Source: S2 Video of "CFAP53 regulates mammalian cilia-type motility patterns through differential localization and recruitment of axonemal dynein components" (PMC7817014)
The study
The authors make mice lacking the Cfap53 gene product and compare different types of motile cilia, including the single cilia of the embryonic node (9+0 microtubule layout) and the multiple cilia of the trachea and brain ventricles (9+2). In normal embryos, node cilia beat with a rotary pattern and produce a flow of fluid in the node cavity.

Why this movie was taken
It records the node of a Cfap53-/- mouse embryo at embryonic day 8.0; a companion movie records a Cfap53+/- control. This is a single greyscale panel with no fluorescent marker. The embryo was collected in DMEM-HEPES with 10% fetal bovine serum and filmed at 25°C with a high-speed CMOS camera at 100 frames per second for 2 s (200 frames, 10 ms apart). The paper's matching still figure outlines the node and mentions a bubble in the mutant recording. Scale bar 10 µm; no clock is printed.

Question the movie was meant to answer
What motion, if any, do the node cilia show in an embryo without CFAP53?

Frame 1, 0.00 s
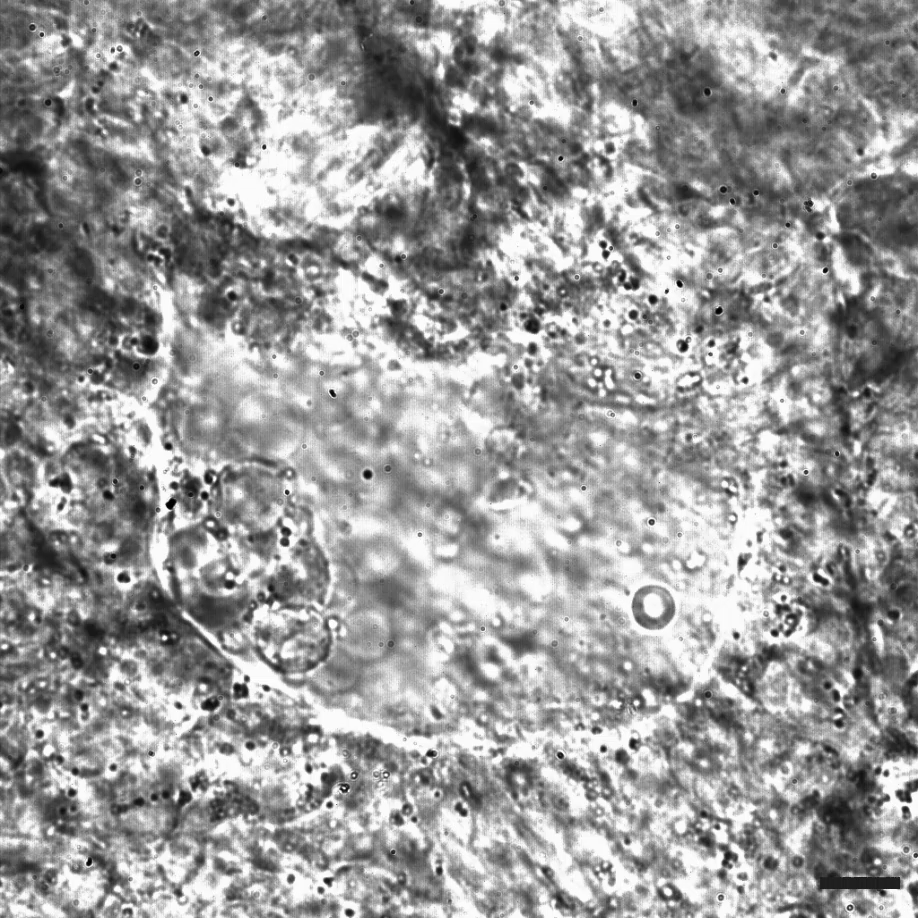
The embryonic node is a fluid-filled pit at the ventral midline, and its pit cells normally break left-right symmetry by stirring that fluid. Each carries a single 9+0 cilium a few micrometres long, in which dynein motors slide the doublet microtubules to drive a rotary beat. In normal embryos the cilia tilt toward the posterior, so their combined rotation pushes fluid leftward, and cells at the node margin respond by biasing gene expression to one side. CFAP53 is a coiled-coil protein associated with cilia and centriolar structures; a role in attaching or supporting dynein arms would make it necessary for this beat. The movie tests whether cilia lacking it rotate, twitch or stand still.

The mutant has nonetheless formed a node: a sharp rim encloses a cavity roughly 70 µm across, with granule-rich tissue around it. A cluster of rounded cells or blebs, possibly shed, sits against one side, and a smooth ring about 5 µm wide near the opposite rim is probably the reported bubble. Small pale spots and streaks over the pit floor may include cilia, but I cannot identify individual shafts with confidence. One frame cannot show whether anything beats; at 10 ms intervals, a normal beat of several to ten cycles per second would be sampled many times per turn.

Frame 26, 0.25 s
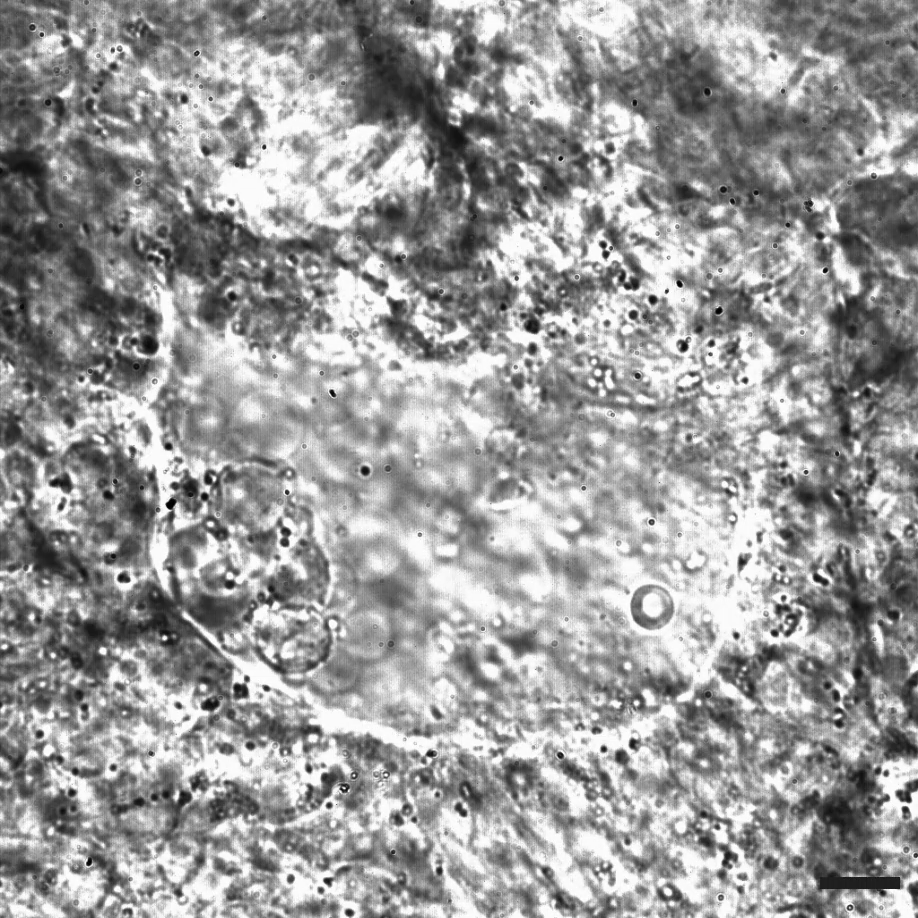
The pit cells of this mutant show no clear ciliary beat over this quarter second. The floor texture keeps its place and shape, with no repeated sweep or circling. At several turns per second, a normal rotary beat would complete at least one turn in this time, so this points toward immotile cilia. Because I still cannot pick out individual shafts, small twitches could be missed.

The node fluid also seems nearly undriven, because small bodies suspended in it move without agreement. A dark particle about 1 µm wide shifts roughly half a micrometre in small, uneven steps, partly toward the cell cluster. A fainter dark body nearby drifts about 0.7 µm away from the cluster, and one of a pair of tiny bright spots wanders about 1 µm beside its still neighbour. The ring-shaped bubble moves only about 0.15 µm while the surrounding tissue stays fixed. Displacements this size, larger for the smaller objects, fit thermal jostling, though weak drift is possible over so short a time. If CFAP53 is needed to retain dynein arms on these 9+0 axonemes, their loss would explain the stillness, but the movie cannot show that.

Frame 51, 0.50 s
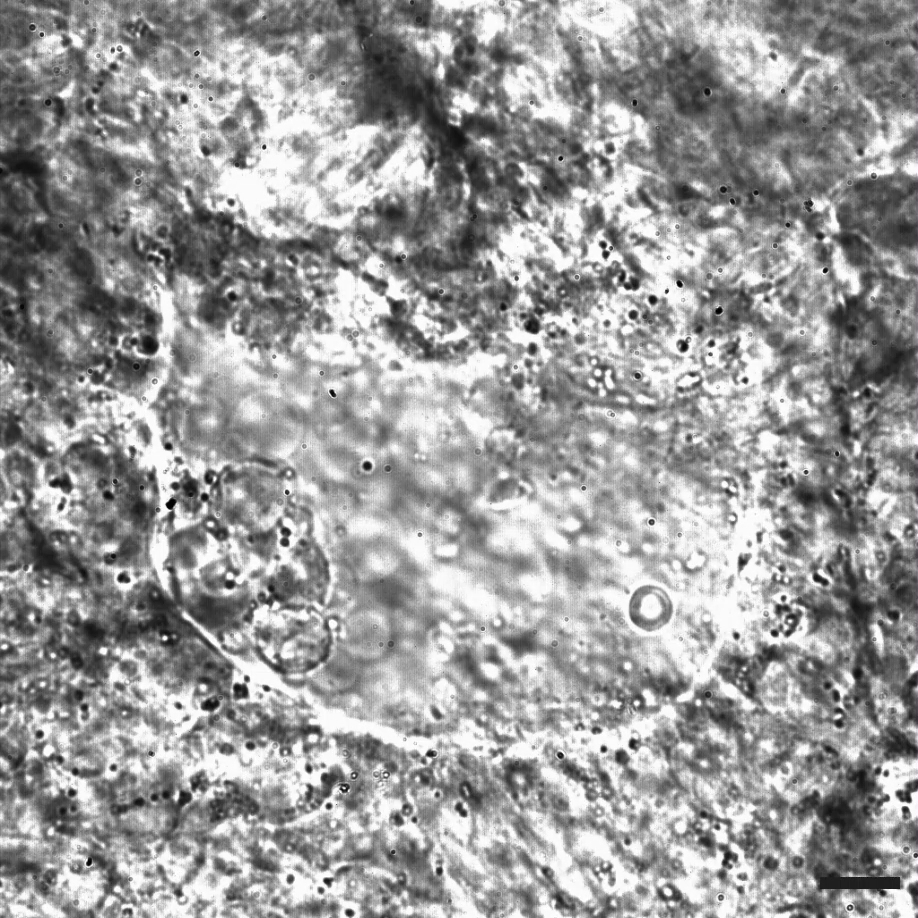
The node fluid shows small bodies wandering together for once, but not a current that carries everything. The suspended 1 µm particle first shifts about half a micrometre one way, then partly retraces that path, ending about 0.7 µm farther from the curved rim. The wandering bright spot and the fainter dark body also end about 0.9 µm away from that rim, whereas the bubble moves only about 0.2 µm, slightly toward it. The bubble's mismatch and the particle's sideways reversal argue against steady shared flow. Spheres of 1 and 5 µm diffusing freely in water would move about 0.5 and 0.2 µm along any one axis in a quarter second, so thermal motion is enough, and three walkers agreeing once is not rare. In normal nodes, flow reported at several micrometres per second or more would typically carry such bodies farther and in one direction.

The pit cells again show no sweeping or circling, and the floor texture keeps its pattern, so the stillness now spans half a second, time for several normal rotations. This favours a loss of beating over a brief pause, although weak twitches of unresolved shafts remain possible.

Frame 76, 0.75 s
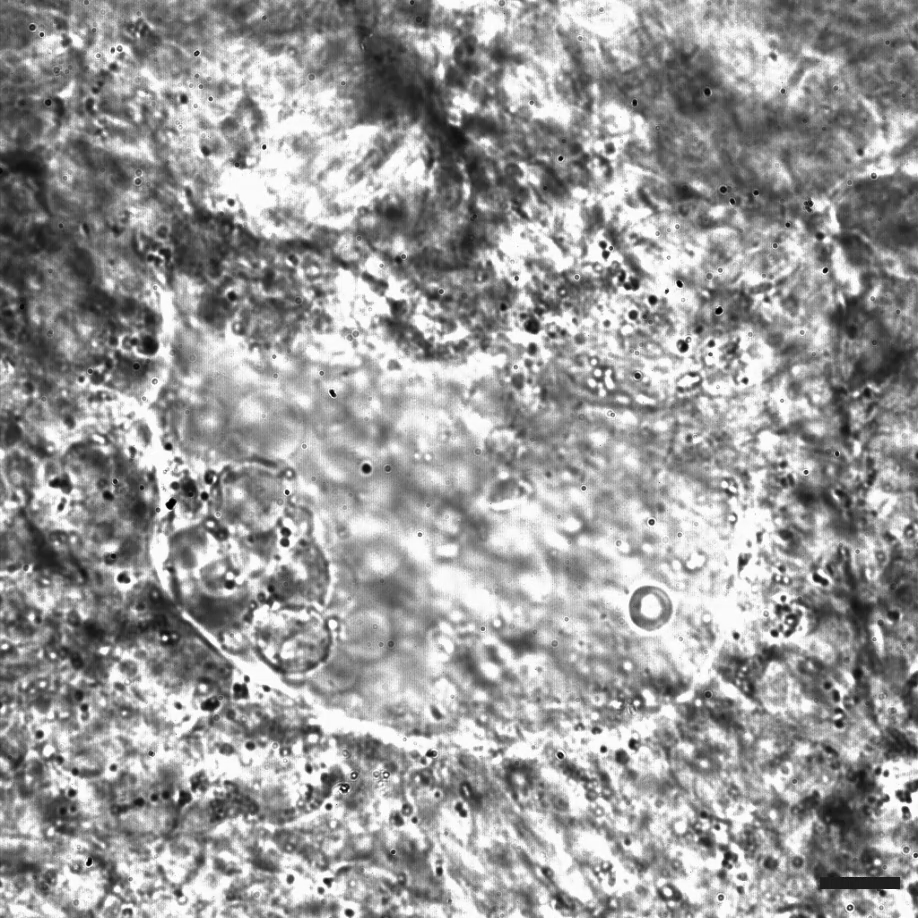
The node fluid remains essentially undriven, because the suspended bodies part ways and transport through the pit still looks like diffusion. The 1 µm particle turns back toward the curved rim and ends only about 0.3 µm from where it started. The fainter dark body goes on about 1.4 µm away from that rim, the wandering bright spot slides about 0.6 µm away from the cell cluster, and the bubble has no net shift. Steady flow should have kept adding displacement in one direction to all of them.

The pit cells still show no circling or sweeping after 0.75 s. Of the two bright spots, one stays put and the other shifts as freely as a suspended particle, so it is probably debris, not a cilium tip. A small dark speck on the floor does jiggle, by up to about 0.7 µm around one spot, but irregularly; a tethered granule or a limp cilium shaken by heat would do this. Filming at 25°C should slow dynein and lower beat frequency, so the companion control is the proper test. In mice lacking functional Dnah11, node cilia are immotile and flow is absent (PMC4519062); Cfap53 mutants in other work often have reversed organs (PMC8195676), as expected if flow fails here too.

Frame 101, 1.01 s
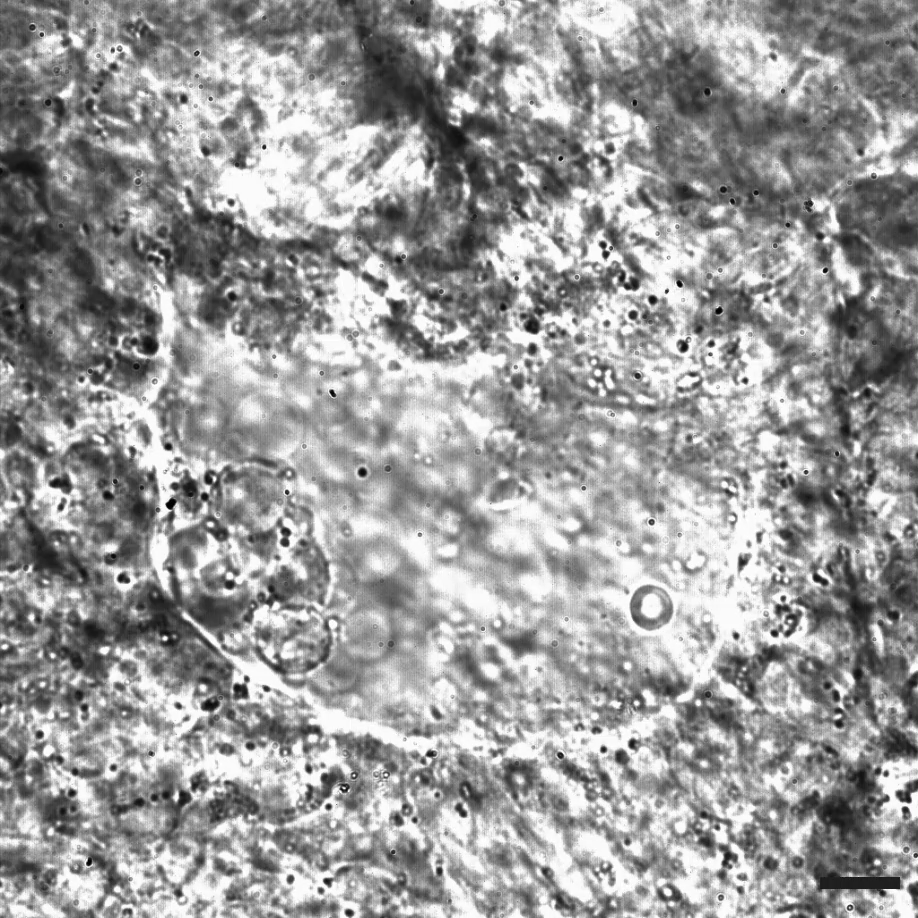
The pit cells have now gone a full second without a visible circling or sweeping cilium, so even a beat slowed to two or three turns per second should have shown itself. The floor pattern holds its place, and the dark speck on it stays within half a micrometre of one spot, with no regular stroke.

The suspended particle makes a net shift of about 0.7 µm, much as in 0.25–0.50 s and again unevenly: it moves little for the first half of the interval, steps toward the curved rim, then turns toward the cell cluster near the end. The fainter dark body reverses by about 1.2 µm, giving back most of its previous run, and the wandering bright spot moves only about 0.35 µm. Both also shift toward the curved rim, but the bubble moves about 0.1 µm, slightly the opposite way. Diffusion still covers this, since a 1 µm sphere should wander about 0.5 µm along each axis in this time. Rotating cilia would probably also stir nearby fluid into loops repeating at the beat rate, and the particle's path has no such rhythm. Very weak drift or small twitches cannot be excluded.

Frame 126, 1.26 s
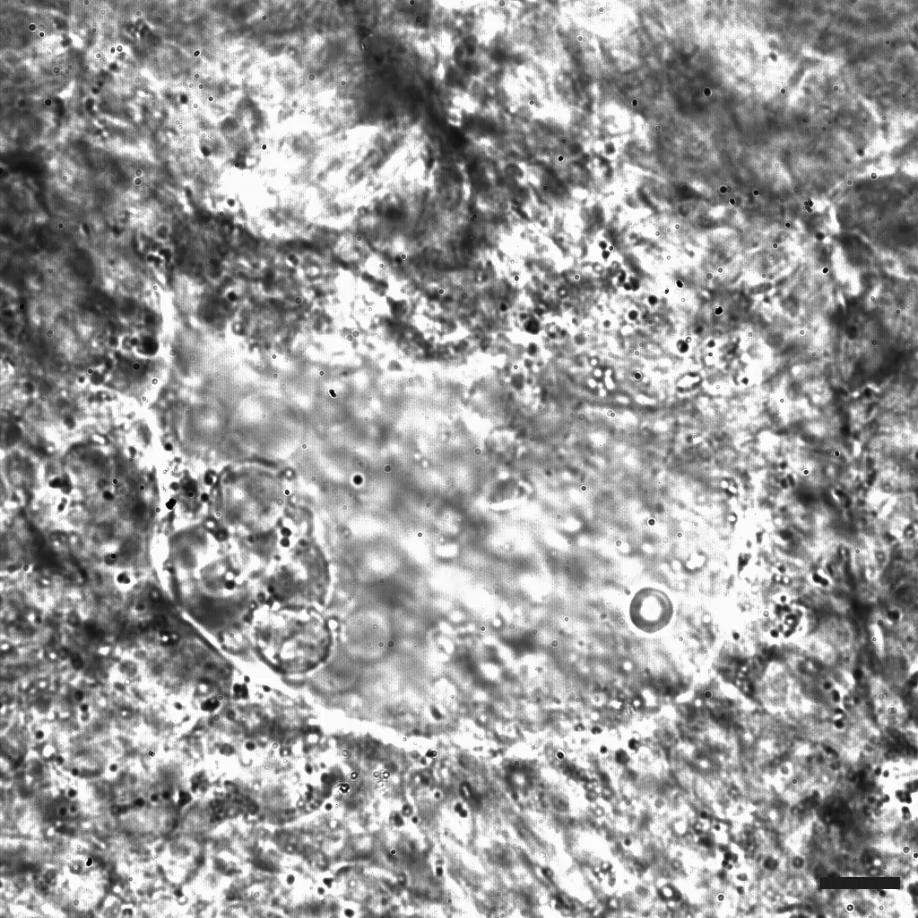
The node fluid gives its clearest hint of shared movement here, though not a convincing one. The suspended particle makes its largest net shift yet, about 1.1 µm toward the smoothly curved rim, and the bubble moves about 0.3 µm in roughly the same direction. The wandering bright spot (about 0.5 µm) and the fainter dark body (about 0.3 µm) also move toward that rim and the cell cluster. Four independent walkers would all head into one quadrant about once in sixty intervals, so a brief drift is plausible. Still, the particle steps sideways toward the cell cluster and partly retraces that path, and thermal motion would carry a 1 µm sphere this far in roughly one interval out of ten. If a drift exists, it is probably only 1–2 µm per second; slow settling or leftover currents in the medium could supply it without any beating cilia.

The pit cells show no matching ciliary activity: the floor texture keeps its pattern, and the one jiggling dark speck wanders irregularly about its spot without a repeated stroke. Whether the next intervals continue this direction or reverse it should help separate drift from diffusion.

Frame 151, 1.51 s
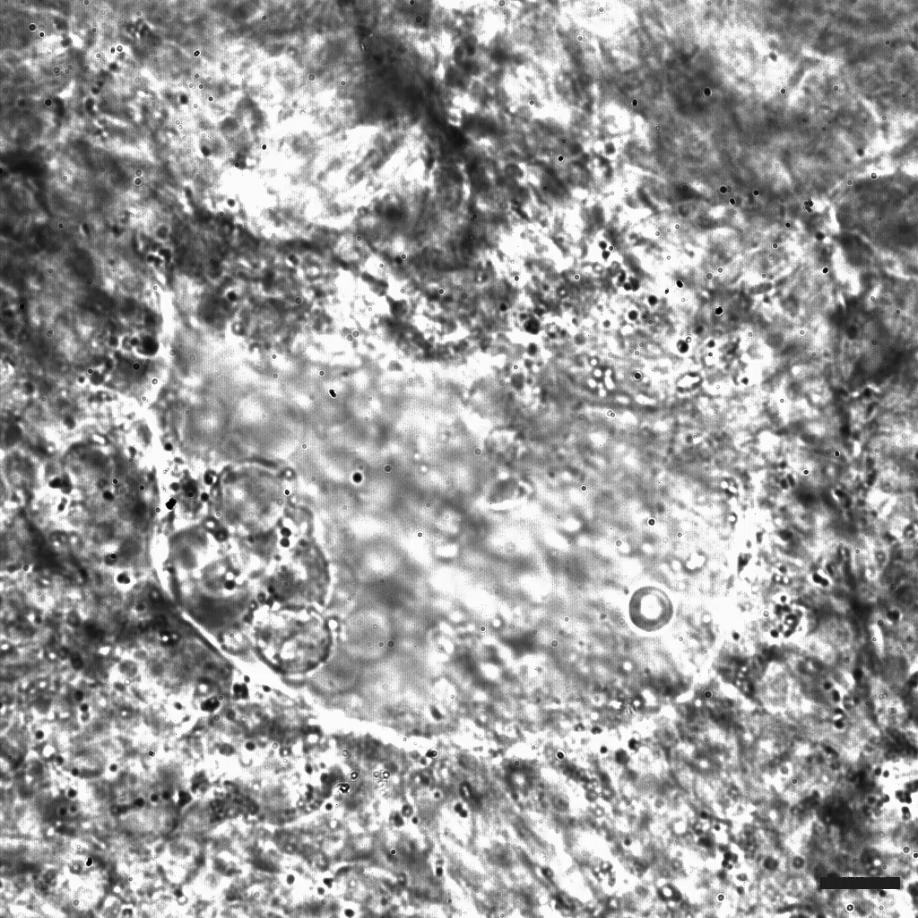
The node fluid does not continue the shared drift suggested in the last interval, so thermal motion again explains it best. The suspended particle moves 0.1–0.2 µm more toward the curved rim and slightly away from the cell cluster during the first tenth of a second. It then reverses by about 0.4 µm, finishing roughly 0.3 µm back from where it began, and the bubble also slips back by about 0.2 µm. The wandering bright spot instead goes on about 0.7 µm, mostly toward the rim, and the fainter dark body turns about 0.8 µm, mostly toward the cluster. A current of 1–2 µm per second should have added another 0.25–0.5 µm in the same direction to each, so the earlier agreement was probably chance or a brief disturbance of the medium, though still weaker drift remains possible.

The pit cells show no circling or sweeping cilium after 1.5 s, and the dark speck on the floor still jiggles irregularly about its spot. Such prolonged stillness fits cilia that are present but unable to beat, yet without resolved shafts it does not exclude missing cilia or tiny twitches.

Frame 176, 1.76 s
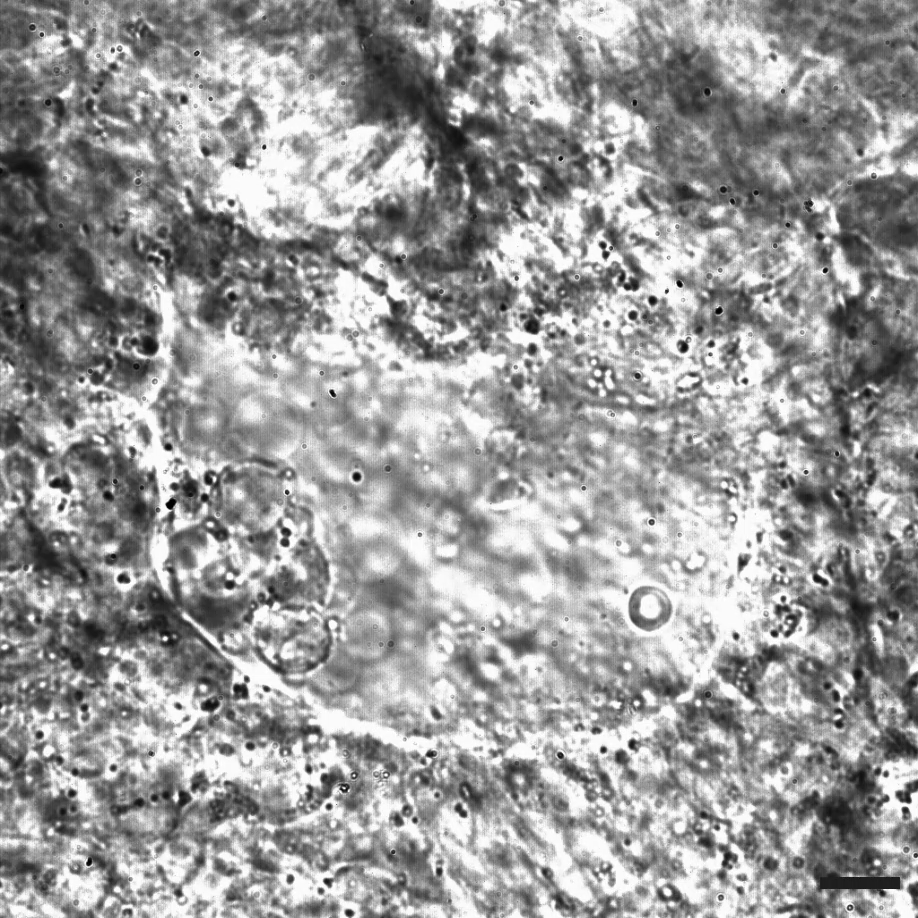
The node fluid still moves like still water. The suspended particle wanders about half a micrometre away from the cell cluster and the curved rim by 1.63 s, then largely retraces that path and ends within 0.2 µm of its start, while the bubble shifts only about 0.1 µm. The fainter dark body meanwhile moves about 1 µm toward the curved rim, and the bright spot about 0.5 µm away from the cluster. Across the seven intervals so far, the particle's steps have a root-mean-square size of roughly 0.6 µm, close to the 0.7 µm expected in two dimensions for a 1 µm sphere diffusing in water, so active stirring is not needed. One caveat is depth: in a covered node, driven flow and its return current run at different heights, and a particle between them could drift little. It should probably still feel periodic agitation from nearby rotating cilia, and none is evident.

The pit cells again show no circling or sweeping cilium, and the dark speck on the floor only jiggles irregularly in place. This persistent stillness fits a failure of the dynein-driven beat, though the molecular cause is not visible.

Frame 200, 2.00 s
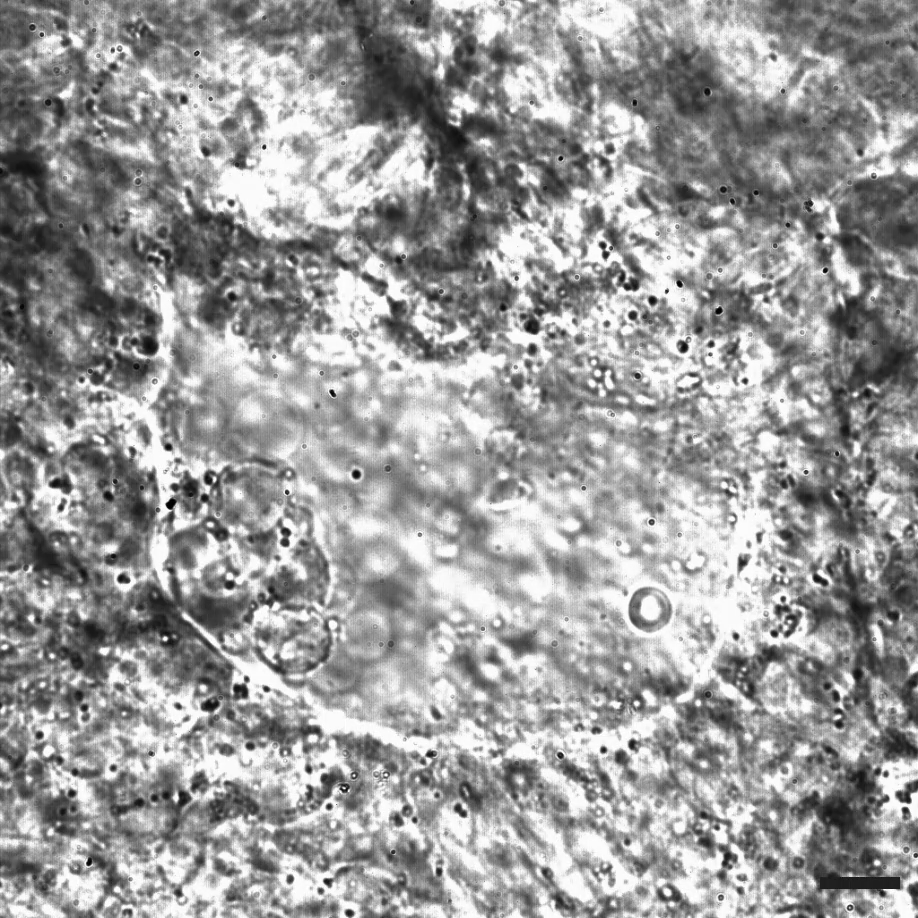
The pit cells complete the two-second recording without one visible circling or sweeping cilium, and their fluid still behaves as if nothing is stirring it. The suspended particle moves about 0.5 µm away from the curved rim, then gives back part of that by 2.00 s. The bubble shifts only about 0.2 µm the opposite way, while the bright spot and the fainter dark body each move about 0.5 µm in opposing directions, so no shared current appears. The dark speck on the floor has stayed within about 0.6 µm of its mean place throughout, without rhythm. Two seconds would hold many normal rotations, making a pause in all the cilia at once unlikely.

The simplest reading is that node cilia without CFAP53 are immotile, although shafts too faint to resolve could still twitch. In other work, human CFAP53 is placed among the proteins lining the doublet microtubules (PMC10973386), and mouse CFAP53 lies at the base of node cilia but also along tracheal axonemes (PMC8195676). Tracheal cilia lacking it still move in a companion movie. Node cilia, with no central pair, probably have less backup if dynein force is lost. This movie shows only the missing motion; testing that mechanism needs dynein staining or electron microscopy.

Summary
The mouse node is a fluid-filled pit whose cells each carry one 9+0 cilium; in normal embryos, dynein-driven rotation of these cilia pushes the fluid leftward and sets body sidedness. This Cfap53-/- embryo has built a node cavity about 70 µm across, but from 0.00 to 2.00 s its pit floor shows no circling or sweeping cilium. In the companion Cfap53+/- node, filmed the same way, at least 25 patches of the floor flicker rhythmically at 5.5–12.5 cycles per second; the same test finds none here.

The fluid behaves as though nearly unstirred. A suspended 1 µm particle wanders and reverses, with its largest step (about 1.1 µm) between 1.01 and 1.26 s, when the other free bodies share its direction, and the bodies part ways by 1.51 s. Over the whole movie it ends about 1.4 µm nearer the cell cluster, the ring-shaped body about 0.5 µm in a similar direction, a tiny bright body about 0.8 µm toward the cluster and curved rim, and a fainter dark body about 1.1 µm away from the cluster. Diffusion in water predicts shifts of up to about that size over 2 s, though a shared drift below 1 µm per second cannot be excluded. Loss of dynein arms could explain the stillness but is not visible here.

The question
The node cilia show no detectable beating in this embryo without CFAP53. The movie answers this largely, with its control: the floor pattern keeps its place, and the rhythm that is plain in the control is absent. Free bodies add indirect support, because their paths are unrelated over the recording and end in different directions. The one restless spot on the floor, a dark speck jiggling within about 0.6 µm of its mean place, has no rhythm and is probably tethered debris or a passive cilium. Individual shafts are not resolved, so missing cilia (loss of CFAP53 disturbs cilium formation in some other tissues, PMC8195676), faint twitches or a few weakly moving cilia remain possible. Even two or three rotating cilia drive only 1–1.7 µm per second near them in other mutants (PMC6124027), close to what this movie could miss. One embryo filmed for 2 s cannot establish how general the defect is.

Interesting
1. The ring-shaped "bubble" may not be gas. It stays about 5.5 µm wide for 2 s, whereas an uncoated gas bubble that small should shrink or rise unless trapped against a surface. It also jostles three to four times less, in diffusion terms, than a free sphere of its size in water, so it probably lies close to a surface or is loosely held, which leaves a trapped bubble possible. It could also be a lipid droplet or a vesicle from a cell. Confidence is low to moderate; lipid and membrane dyes, or tracking in depth, would test this.

2. A cluster of rounded cells or blebs sits inside the cavity rim and holds its place. It could be dying cells, dissection damage, or shed material that weak flow fails to clear. Confidence is low; compare its frequency in controls and mutants, with caspase and membrane-integrity staining.

3. The 1 µm particle and two smaller-looking bodies diffuse about as freely as in water, and their paths are uncorrelated, so thick fluid probably does not explain the missing motion where they lie. Confidence is moderate, from three bodies at unknown depths. Tracking many beads at several depths would measure viscosity and reveal weak flow; added viscous medium in controls would show how much load normal cilia tolerate.

